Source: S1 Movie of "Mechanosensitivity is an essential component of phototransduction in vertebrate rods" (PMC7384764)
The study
The authors use electrical recording, calcium imaging, optical tweezers and antibody staining to ask whether rods respond to mechanical force, and whether this has any part in how they respond to light.

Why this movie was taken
The authors also tracked single rods with a bead held by optical tweezers. This movie is a check by ordinary video, with the trapping laser off and rods still in a piece of retina, so not held down by sticking to the dish. It is a single bright-field view under infrared light (750 nm) with a 60× objective; there is no fluorescent marker, and no drug is mentioned. A visible light stimulus is given during the recording; its frame is not stated. The methods give 2 frames per second for this type of recording, but not for this file specifically. The caption gives about 120 nm per pixel (the methods give about 220 nm for binned images). No clock or scale bar is visible in the frames supplied.

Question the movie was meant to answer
Does light change the outer segments of the rods in any visible way, and if so how, when and for how long?

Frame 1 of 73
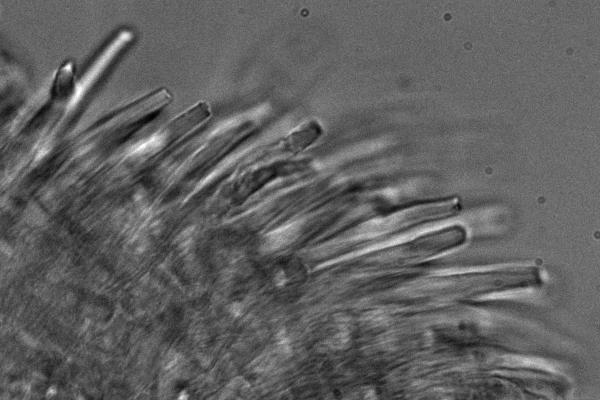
Rod photoreceptors fringe the edge of this piece of frog retina, their outer segments pointing outward into the bath while their inner ends disappear into the tissue. In the living eye the outer segment tips sit among pigment epithelial processes; here they are exposed, with their bases still held by the retina. Each outer segment is a membrane cylinder packed with stacked, rhodopsin-rich discs, and this dense stack probably gives the rods their strong contrast without a label.

From other work, cGMP keeps channels in the outer segment membrane open in darkness, letting in sodium and calcium. Light activates rhodopsin, then transducin and phosphodiesterase; cGMP falls, the channels close and calcium drops. The experiment asks whether this chemical cascade also has a mechanical side, changing the length, width or position of the outer segment. Infrared at 750 nm excites rhodopsin only very weakly, so the rods are probably near their dark state until the visible stimulus arrives.

At present several rods are straight and smooth-sided with crisp, blunt tips, which suggests intact disc stacks. A few near the middle of the fringe look irregular and granular, perhaps damaged during dissection. One frame cannot show movement, so these sharp tips serve as the baseline.

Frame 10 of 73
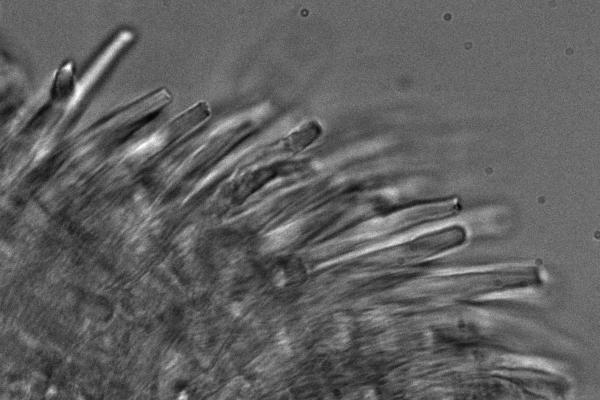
The rods hold still over these frames: the straight outer segments keep their length, width and angle, and their tips stay close to where they were at the start. Tips and the tissue around their bases creep together by only some 10–20 nm if the caption's scale applies, so the distance from base to tip does not change. A later movement of tips relative to bases could therefore be assigned to the rods themselves.

The irregular, granular rods near the middle of the fringe are also unchanged. They are not visibly swelling or breaking up, so whatever damage they carry is not progressing on this timescale, about 4.5 s if the recording ran at 2 frames per second.

This stillness fits rods still in darkness, with their channels partly open and a steady ion flow, but it cannot prove that: light may already have arrived without a visible effect, or with a delayed one.

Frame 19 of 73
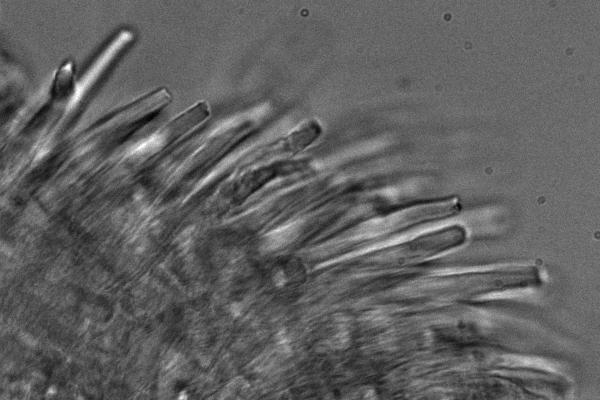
The rods stay mechanically quiet through a second stretch. The straight outer segments keep their length, width and angle, and the irregular ones near the middle of the fringe neither swell nor fragment. What movement there is belongs to the whole piece of retina: tips and bases have crept together by roughly 40 nm since the start, at the caption's scale, with no change in the distance between them.

The baseline is now about 9 s long if the rate was 2 frames per second. Unheld tips that stay this steady suggest that the disc stack and its surrounding membrane are stiff enough, and the bases well enough anchored, for the rods not to sway visibly in the bath. The slow creep is far too gradual to be mistaken for a sudden light response.

The rods could still be in darkness, but transduction itself makes no change that must be visible here: channels can close, and calcium fall, without resolvable movement. Stillness therefore cannot date the stimulus.

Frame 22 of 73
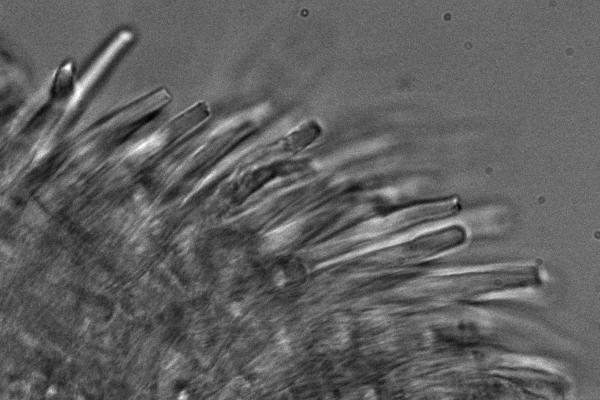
The rods show no mechanical response over these three frames, about 1.5 s if the rate was 2 frames per second. The smooth, round-ended rod, its narrower neighbour and the long rod beside them all keep their tips, widths and angles, and the irregular rods are likewise unchanged. No single frame shows a brief twitch that then recovers.

In other work, light-driven outer segment movements include a very fast shortening, within milliseconds to tens of milliseconds, and a slower lengthening over seconds, attributed at least partly to water entering the outer segment. The fast kind could fall between frames or be too small to resolve here, so its absence means little. The slow kind, if large enough, would build up from frame to frame, and no such trend has begun. The rods are therefore either still unstimulated or not yet showing a resolvable change in shape.

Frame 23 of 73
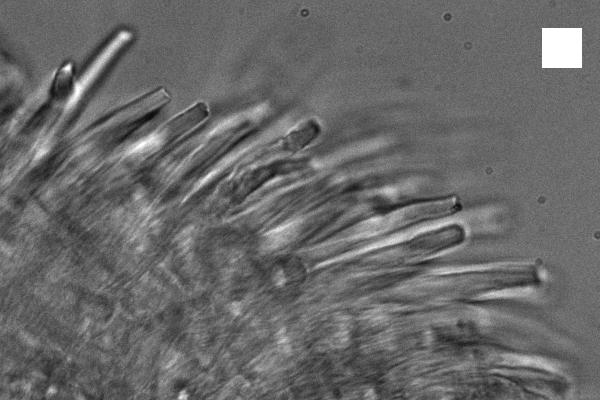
The rods receive their light stimulus: a white marker appears, and stray light brightens the tissue by about a fifth while the bath barely changes. The earlier stillness can therefore be read as the dark baseline.

The rods respond within this one frame interval. All along the fringe, including the long rod, a granular one and the bright rod at the far end, tips jump about 120–190 nm at the caption's scale. The tissue at their bases moves too, by roughly 80–90 nm and mostly sideways, so part of the jump is a shift of the whole piece. But every tip measured also moves inward relative to its base, by about 60–130 nm, and this inward motion mostly fades toward the tissue. A shift or turn of a rigid piece would not do that; shortening would, although tilt out of the focal plane could mimic it. The narrow rod's end changes contrast as well. Specks in the view stay put, but they may sit on the glass or in the optics.

This speed is too fast for slow swelling. In rat rods, strong flashes cause contraction within milliseconds, attributed to charge movement as rhodopsin is activated, before osmotic water flow can act (PMC12775420). That could apply here, as could a step later in the cascade, but a stimulus-linked jolt or heating remains possible.

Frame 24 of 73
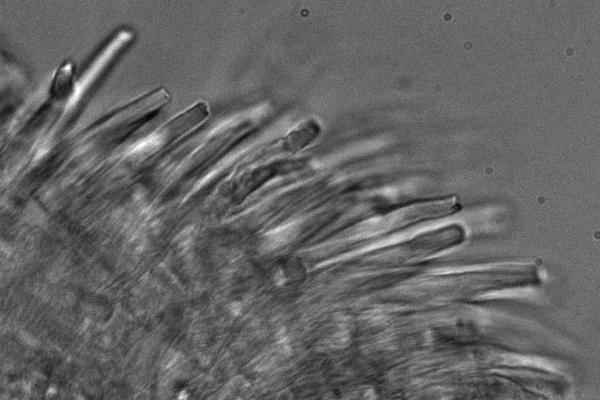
The rods keep most of the new position although the marker has gone. The stimulus light has not quite ended: the tissue is still brighter than in darkness, by about half as much as in the previous frame, so the light ran on into this frame.

The jump neither grows nor springs back to the start. The inward shift of the tips relative to their bases averages about four fifths of its value one frame earlier. That may be a small elastic recoil, but stray light on the tissue could also bias such a slight difference. Most of the change is held, which makes a jolt with full immediate recoil unlikely, while a lasting displacement of the tissue still accounts for part of it.

In other work, amphibian rod channels stay closed well beyond a brief flash, because rhodopsin, transducin and phosphodiesterase take time to shut off. The cascade is probably active here. No slow lengthening of the outer segments is visible yet, though one interval is too short to exclude it.

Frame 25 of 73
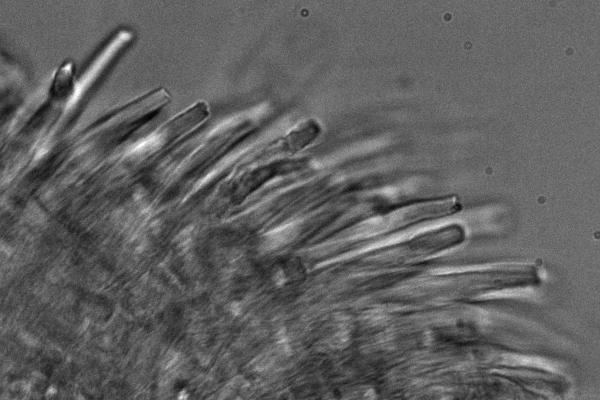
The rods hold their new state now that the stimulus light is over: the tissue is back to its dark brightness, about 1 s after the marker at the assumed rate. Tips remain displaced inward relative to their bases by the same average amount as one frame earlier, roughly 80 nm at the caption's scale, and no outer segment visibly swells or breaks.

The slight change in fine contrast around the bases and in the rounded body near the smooth rod fits the loss of stray light rather than a change in the cells. The tissue too keeps the small displacement it made when the light came on, so the bases did move once and have not returned.

The inward pull must therefore have been complete within the first interval of light and does not depend on the light staying on. The cascade is probably still active, with cGMP low and many channels closed, but that chemistry is invisible here. Slow lengthening from water entry, if it occurs, has not yet reached a measurable size.

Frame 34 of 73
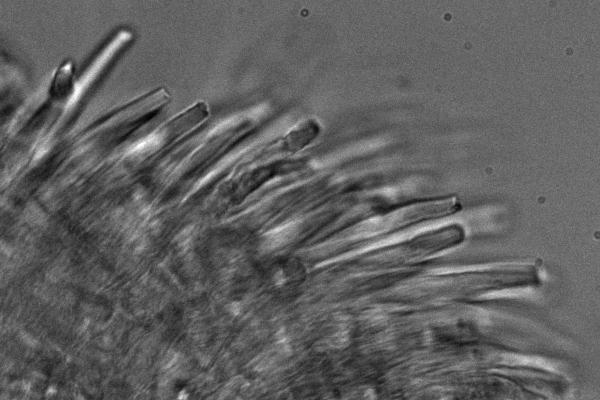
The rods keep their shortened look through about 5.5 s after the marked stimulus, at the assumed rate. Averaged over seven rods, tips stay displaced inward relative to their bases by almost the same amount as just after the light, and the granular rods neither swell nor break up. The whole piece of retina resumes its slow creep, some 20 nm in this stretch at the caption's scale, carrying tips and bases together; the rounded body at the smooth rod's base goes with it.

If the step was a contraction, it has become a sustained shorter state, which could fit transduction that is still active after a bright flash, or a structural change that relaxes slowly. In rat rods the fast contraction can also persist for seconds (PMC12775420).

Slow lengthening by water entry has now had several seconds to build up, yet on average the rods regain less than about 10 nm. Osmotic swelling here is therefore small, slower to develop, or offset by continued shrinkage.

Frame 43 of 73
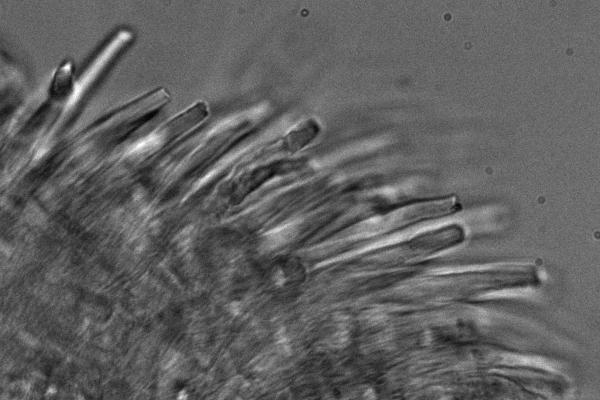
The rods remain displaced to about 10 s after the marked stimulus, at the assumed rate. On average the inward shift of tips relative to bases eases by less than 10 nm in this stretch, at the caption's scale, while retina and rods keep creeping together. The narrow rod is an exception: its inward shift has fallen to little more than half of its size just after the light, although its changed tip contrast makes that less certain. The granular rods are intact, so there is no sign of delayed damage from the light.

Most of the step therefore still does not reverse. In other work, salamander rods respond to a dim flash for about two seconds (PMC9796569), whereas a saturating flash can keep amphibian channels closed for much longer. A contraction tied to closed channels could therefore persist if this flash was bright, but its strength is not given. A shape change that outlasts the electrical response, or a lasting tilt of the rods, would look the same. No general slow lengthening has appeared.

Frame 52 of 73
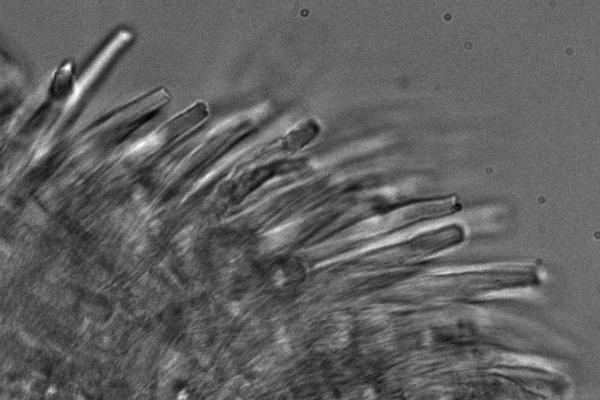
The rods again keep most of their displacement, now to about 14.5 s after the marked stimulus at the assumed rate. The average inward shift of tips relative to bases does not change measurably, and the granular rods remain intact.

The retina itself does creep, in much the same direction before and after the light, but only by about 1–2 nm per frame at the caption's scale. The step at the stimulus was some 50 to 100 times larger than that in a single frame, so it was a separate event and not part of the drift. That timing suits a light-triggered contraction; a stimulus-linked displacement of the piece explains the movement of the bases, but not the extra inward pull of the tips unless the rods also tilted.

The rods' lack of general recovery cannot tell whether their channels have reopened, because the shape and the current need not recover together. Any average swelling in this period is too small to measure.

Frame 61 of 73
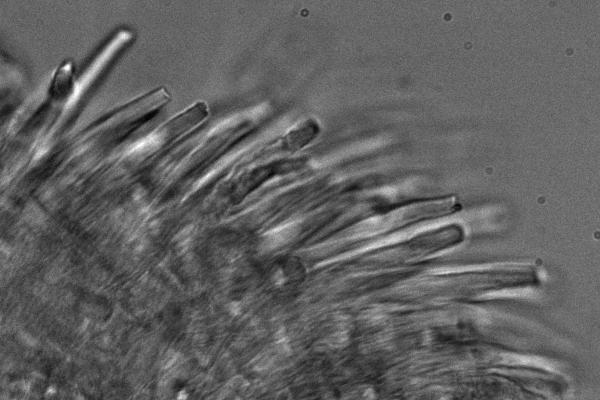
The rods show no general recovery to about 19 s after the marked stimulus, at the assumed rate. Averaged over seven rods, the inward shift of tips relative to bases is as large as a few seconds after the light, and the granular rods remain intact. It still fits a sustained contraction, with a lasting tilt of the rods as the alternative.

The specks in the view have kept their places for many seconds, even one that overlies the long rod's tip, whereas micrometre-sized particles free in the bath should wander visibly. They are therefore stuck to the glass or are dirt in the optics. If stuck to the glass, they argue against a chamber shift at the flash; if in the optics, they do not. The comparison of each tip with its own base does not depend on them.

Average lengthening of the outer segments remains undetected. The slow creep of the retina continues and carries rods and bases alike.

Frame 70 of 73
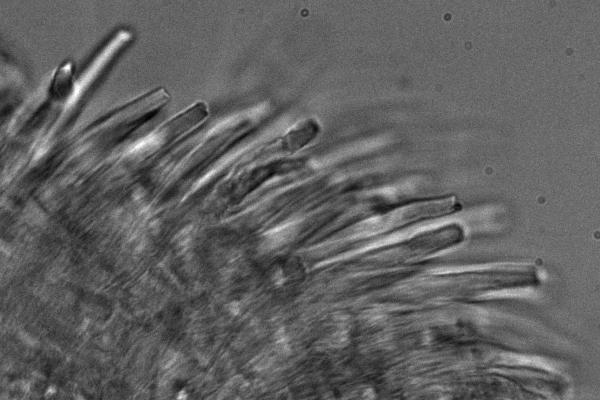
The rods still hold their displacement about 23.5 s after the marked stimulus, at the assumed rate. At the far end of the fringe, the long, bright rod and its two blunt-ended neighbours have drifted a little farther along with the creeping retina, but their tips remain drawn in relative to their bases, as does that of the smooth rod. The granular rods are intact.

The rods are no longer alike. The smooth rod and the far bright rod are drawn in slightly more than just after the light, while the narrow rod has lost over half of its shift; these opposite trends cancel in the average. They could reflect individual recovery and slow shrinkage, or gradual bending and tilt as the tissue creeps.

Any common response at this scale was therefore confined to the start of the light: a small, fast step, with neither general recovery nor slow lengthening afterwards. If that step was a contraction, the outer segments have held it far longer than the light lasted, through sustained phototransduction or a structural change in the disc stack that relaxes slowly. Stillness cannot separate these.

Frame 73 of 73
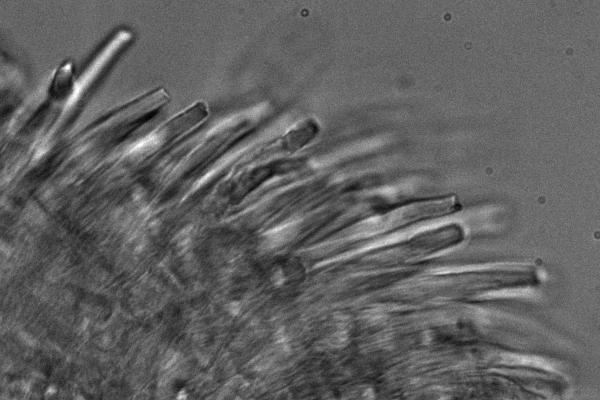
The rods end the recording without further mechanical change over these last frames, about 25 s after the marked stimulus at the assumed rate. Their tips are still drawn in relative to their bases by roughly 75–80 nm on average at the caption's scale, and the granular rods are intact.

For the question asked, the rods offer one response: a step when the light came on, made of a small shift of the whole piece plus an inward pull of the tips on every rod measured, with neither general recovery nor later lengthening. The speed of the pull fits a fast contraction started by rhodopsin activation or an early step of the cascade, and its persistence would need a lasting change in the outer segment. Tilt of the rods as the tissue moved remains the main alternative. A repeat without visible light, or with transduction blocked, would help separate these.

The absolute sizes are uncertain. The outer segments look only about 2–2.6 µm wide at the caption's scale, whereas frog outer segments are about 6 µm (PMC4619631), so the true movements may be two or more times larger.

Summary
Rods detect light in outer segments packed with rhodopsin-bearing discs. From other work, activated rhodopsin drives transducin and phosphodiesterase; cGMP falls, channels close and calcium drops. This unlabelled movie shows only whether that chemistry has a mechanical partner.

At an assumed 2 frames per second, the rods kept their length for about 11 s in darkness (frames 1–22) while the whole retina crept very slowly. At frame 23 the stimulus marker appeared and stray light brightened the tissue; about half that brightening remained in frame 24 and none in frame 25. Within the first of these frames, tips all along the fringe jumped about 120–190 nm at the caption's scale. The tissue at the bases moved too, mostly sideways, but the tips of all seven rods measured also moved inward relative to their bases, by 60–130 nm in frame 23 and about 80 nm on average from frame 24.

That average inward shift persisted to the end (frame 73, about 25 s later), with no general recovery, slow lengthening or break-up, and no widening common to the rods. The speed suits a fast contraction; tilt of the rods as the tissue shifted could mimic it.

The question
Yes, light is followed at once by a visible change, but its nature is only partly settled. The step was complete within about 0.5 s of the marker and most of it lasted at least 25 s, if the assumed rate is right. It was 50 to 100 times larger than the creep between frames. The inward motion is largest toward the tips and mostly fades deeper in the tissue, which fits shortening rather than a shift or turn of a rigid piece.

The movie does not show whether the outer segment alone shortens, because its base is hidden in the tissue, and tilt out of focus cannot be excluded. It also lacks a no-light control. Sizes depend on the scale: the outer segments look 2–2.6 µm wide at the caption's value but should be about 6 µm (PMC4619631), so true movements may be two or more times larger.

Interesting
1. The rods respond together but then diverge. The long rod beside the smooth one moves inward as much as the others. By the end the narrow rod has lost about two thirds of its inward shift, while the smooth and far bright rods have gained slightly. This could reflect different recovery, or bending as the tissue creeps. Confidence is low to moderate. Tracking base and tip of many rods at higher speed, with focus held, would help.

2. A granular, apparently damaged rod also draws in, by about 60 nm at the caption's scale, somewhat less than most intact rods. Either it can still transduce light, or it is carried by its surroundings. I am fairly sure it moves, but unsure why. Calcium imaging of the same rod, and a repeat with phosphodiesterase blocked, would help decide. If the contraction comes from rhodopsin activation itself, as proposed for rat rods (PMC12775420), blocking phosphodiesterase should not abolish it.

3. The narrow rod's tip changes contrast at the flash and keeps its new look in frames 25–73. Disc packing or refractive index may have changed, but tilt or focus is at least as likely. I am fairly sure of the change, not its cause. Focal stacks or quantitative phase imaging before and after light could separate these.

